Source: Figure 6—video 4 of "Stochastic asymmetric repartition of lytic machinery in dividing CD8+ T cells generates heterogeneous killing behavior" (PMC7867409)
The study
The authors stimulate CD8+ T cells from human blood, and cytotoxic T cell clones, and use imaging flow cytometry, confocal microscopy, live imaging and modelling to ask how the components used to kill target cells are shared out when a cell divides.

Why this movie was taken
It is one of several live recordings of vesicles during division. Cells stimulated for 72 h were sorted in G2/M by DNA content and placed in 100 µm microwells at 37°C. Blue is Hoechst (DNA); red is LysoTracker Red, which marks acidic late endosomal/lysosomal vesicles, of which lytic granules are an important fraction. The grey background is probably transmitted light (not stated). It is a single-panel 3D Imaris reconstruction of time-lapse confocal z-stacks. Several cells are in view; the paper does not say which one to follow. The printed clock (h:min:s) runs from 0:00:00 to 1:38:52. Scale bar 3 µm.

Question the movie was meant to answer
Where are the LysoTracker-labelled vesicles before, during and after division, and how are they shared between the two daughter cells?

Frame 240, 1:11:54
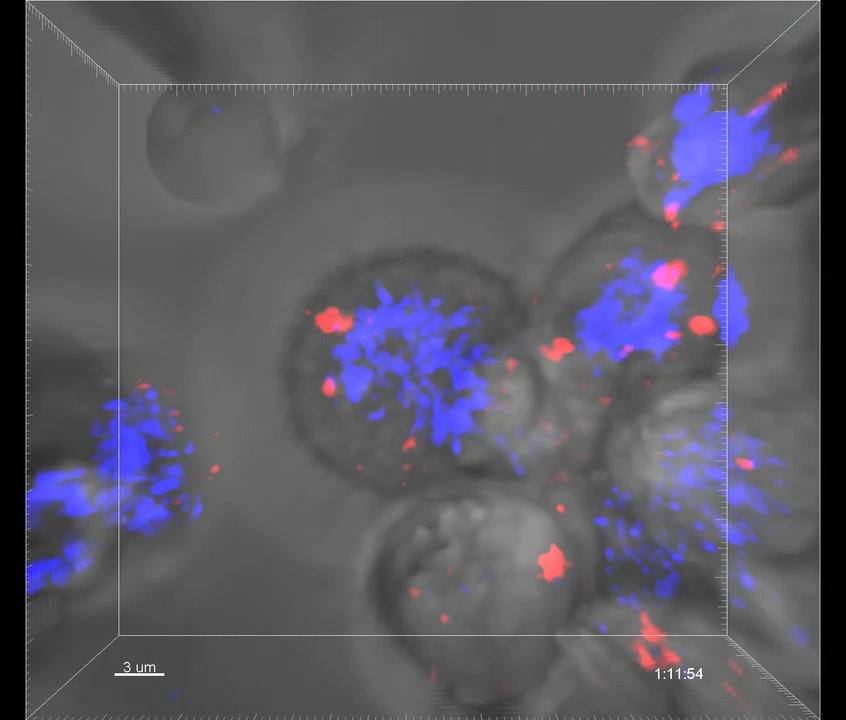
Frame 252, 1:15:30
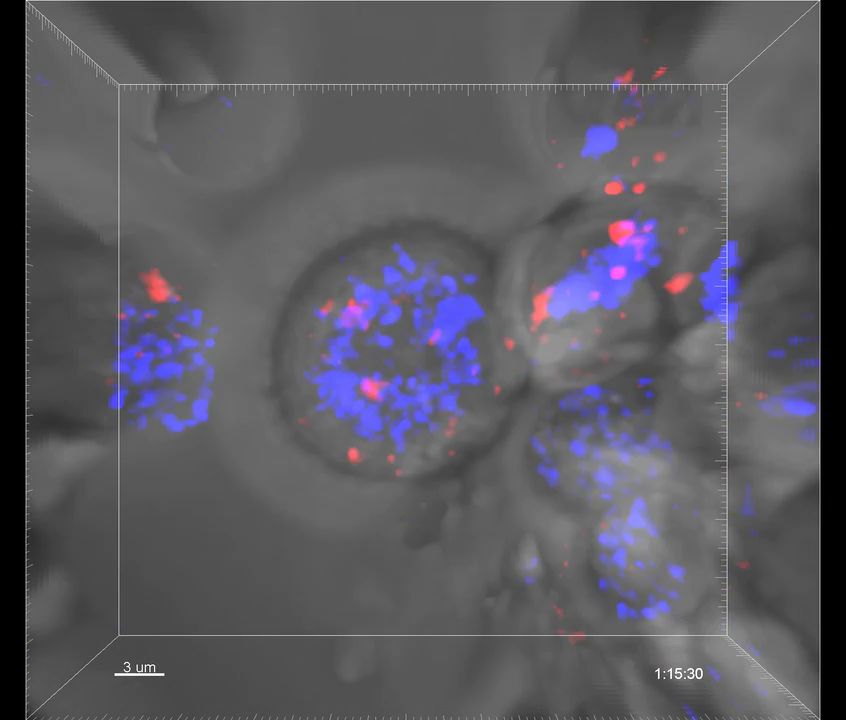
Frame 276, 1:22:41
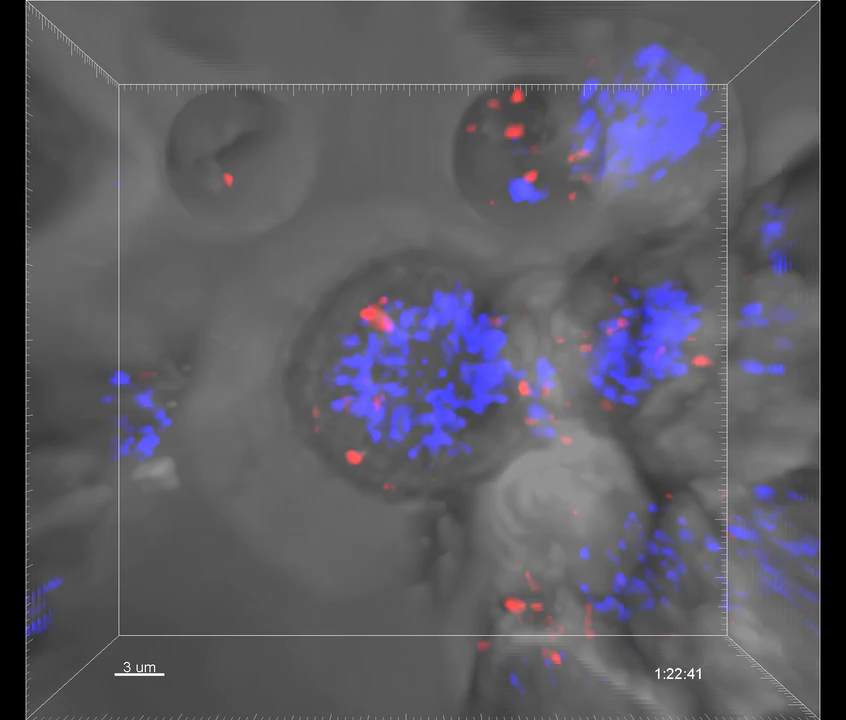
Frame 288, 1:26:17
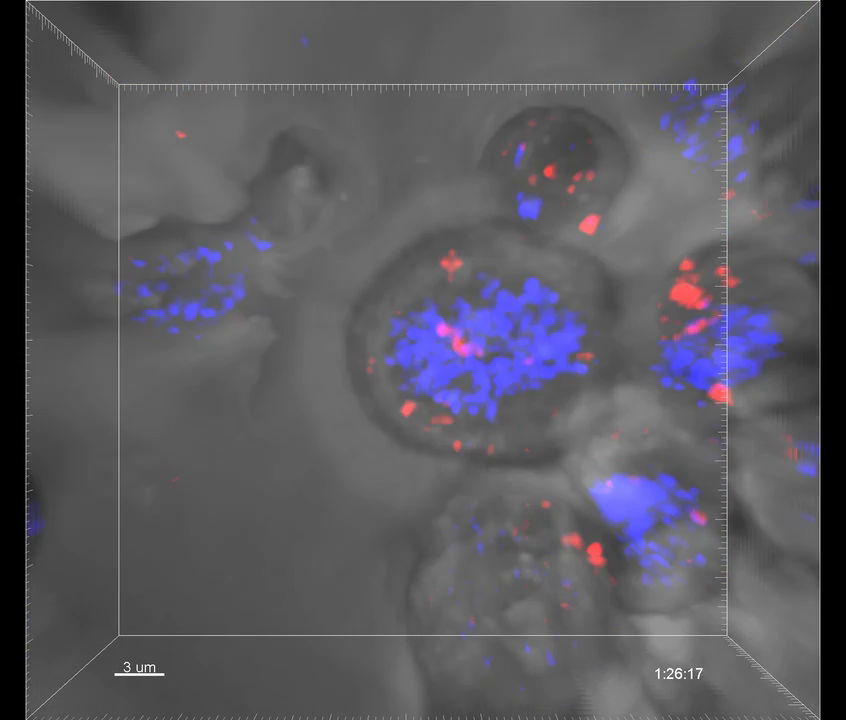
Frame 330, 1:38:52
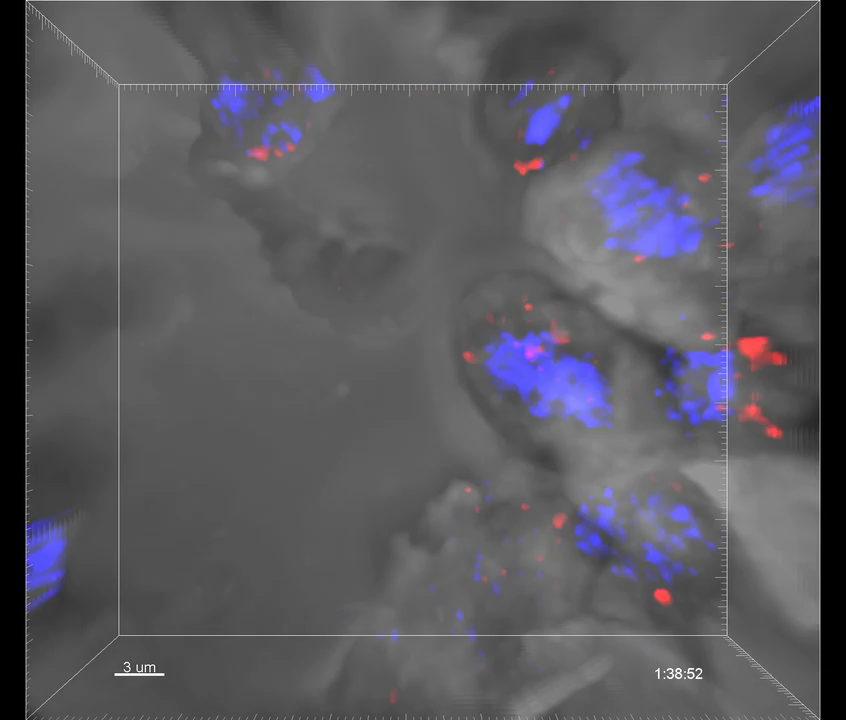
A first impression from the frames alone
One daughter holds most of the visible acidic vesicles. Seen: at anaphase most signal lies by the lower chromosome set, and afterwards the lower daughter carries roughly 70-85% of the visible LysoTracker signal through 1:38:52. This bears directly on the movie's question. Inference: a few large clusters landing on one side could produce it by chance. The upper daughter is crowded and depth is limited, so hidden vesicles could reduce the imbalance.

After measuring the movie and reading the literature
One daughter T cell shows more acidic vesicles
In one dividing killer T cell, one daughter shows more of the visible acidic vesicles at five of six time points, mostly because of a single large cluster, but the source paper already presents this cell as its example of uneven sharing.

The test that would settle this, summing LysoTracker through the raw stacks, cannot be run on a rendered movie. The nearest control failed: the same measurement finds imbalance in the cell the authors call symmetric (video 3: 0.39 at first, then 0.57-0.87 over eleven points). The figures below therefore describe visible signal in one cell, not content.

The central cell enters anaphase at 1:29:53 and is two cells by 1:33:28. Images are held for six frames, leaving six independent points from anaphase on. The lower daughter is richer at five of six: 0.86-0.98 at anaphase and 0.71-0.88 at the four points from 1:33:28, using drawn outlines. Nearest-chromosome allocation agrees (0.66-0.88 for those four). At one threshold, four of six points fall within the claimed 70-85%.

The sixth point reverses. At 1:31:40 the lower share is 0.01-0.26, because the largest cluster sits in the closing neck and projects to the upper side. Assigning that one cluster to the lower cell gives 0.74 instead of 0.21. That it did go down is inference, since clusters cannot be followed between images.

One cluster dominates throughout. Without the largest blob, the split lies within 40-60% at four of six points, and with disc allocation the upper cell holds more of the rest at three of six. Total visible red also varies about twofold, and up to a quarter of counted pixels are saturated.

This fits the reader's suspicion about a few large clusters. Random assignment of the visible blobs gives a split outside 40-60% in 69-100% of draws. That shows chance is sufficient, not that it is the cause. Merging of vesicles in the rendering favours chance, and one cell cannot exclude directed segregation, which others propose for lysosomes in human CD8+ T cells and neural stem cells.

In video 5 the uneven cell is outside 40-60% at three of five points and the even cell at two of three, switching side. A furrow cluster also appears in granzyme B video 2, but a spot lies in the midzone of even video 1 too, so it is a lead only.

The finding is already in the source paper. Figure 6D outlines these same cells, the text calls the split outside 40-60% at all time points measured, and the authors describe clustering and model random sharing. What remains is a caution: a single cluster decides the visible split, and the movie contains a reversed point that the figure does not show.

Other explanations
1. Projection, depth and display threshold produce or inflate the imbalance (about 0.30). For: red varies about twofold, share depends on threshold and on one blob, the symmetric cell reads uneven. Against: authors' integrated measurement, though its method (3D sum or projection) is not specified in the Methods read.
2. Neighbour signal counted in the lower daughter (about 0.05). For: red-rich neighbour touches it. Against: outlines mostly exclude it, and the main cluster at 318-324 lies inside the cell.
3. Directed segregation (about 0.05; can coexist). For: LAMP1 asymmetry in human CD8+ T cells. Against: in the source paper unevenness is not inherited, needs no polarity cue and lacks T-bet or c-Myc asymmetry. Not testable in one cell.
4. Change in acidity or dye after division. Untested; the excess is already present at anaphase, which argues against it as sole cause.

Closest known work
Nearest: PMC7867409 (source, opened): same cell, same observation, same explanation (random sharing with some clustering). Left as new: only the cautions that one cluster decides the visible split and that 1:31:40 is reversed in projection.
PMC13753999 (opened at passages): LAMP1 asymmetric in mitotic human CD8+ T cells, fixed cells; linked to fate rather than chance.
PMC8836802 (opened at passages): lysosome asymmetry in human neural stem cells by LAMP1 and live LysoTracker; linked to Notch.
PMC12807857 (abstract only): mitochondria in CD8+ T cells.

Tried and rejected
Not possible: raw-stack volume integration; comparison with granzyme B or perforin in this cell. Came out against: video 3 as negative control; removal of the largest blob, leaving 40-60% at 4 of 6 points. Rejected: neighbour spill-over as main cause; frames 294-330 as independent samples, since images are held 6 frames. Video 3 automatic labels at its frames 300-306 were not used because vertical order became ambiguous: frame 300 reads 0.83 by hand centres and 0.19 automatically. One search for lysosomes at the furrow gave no closer match.

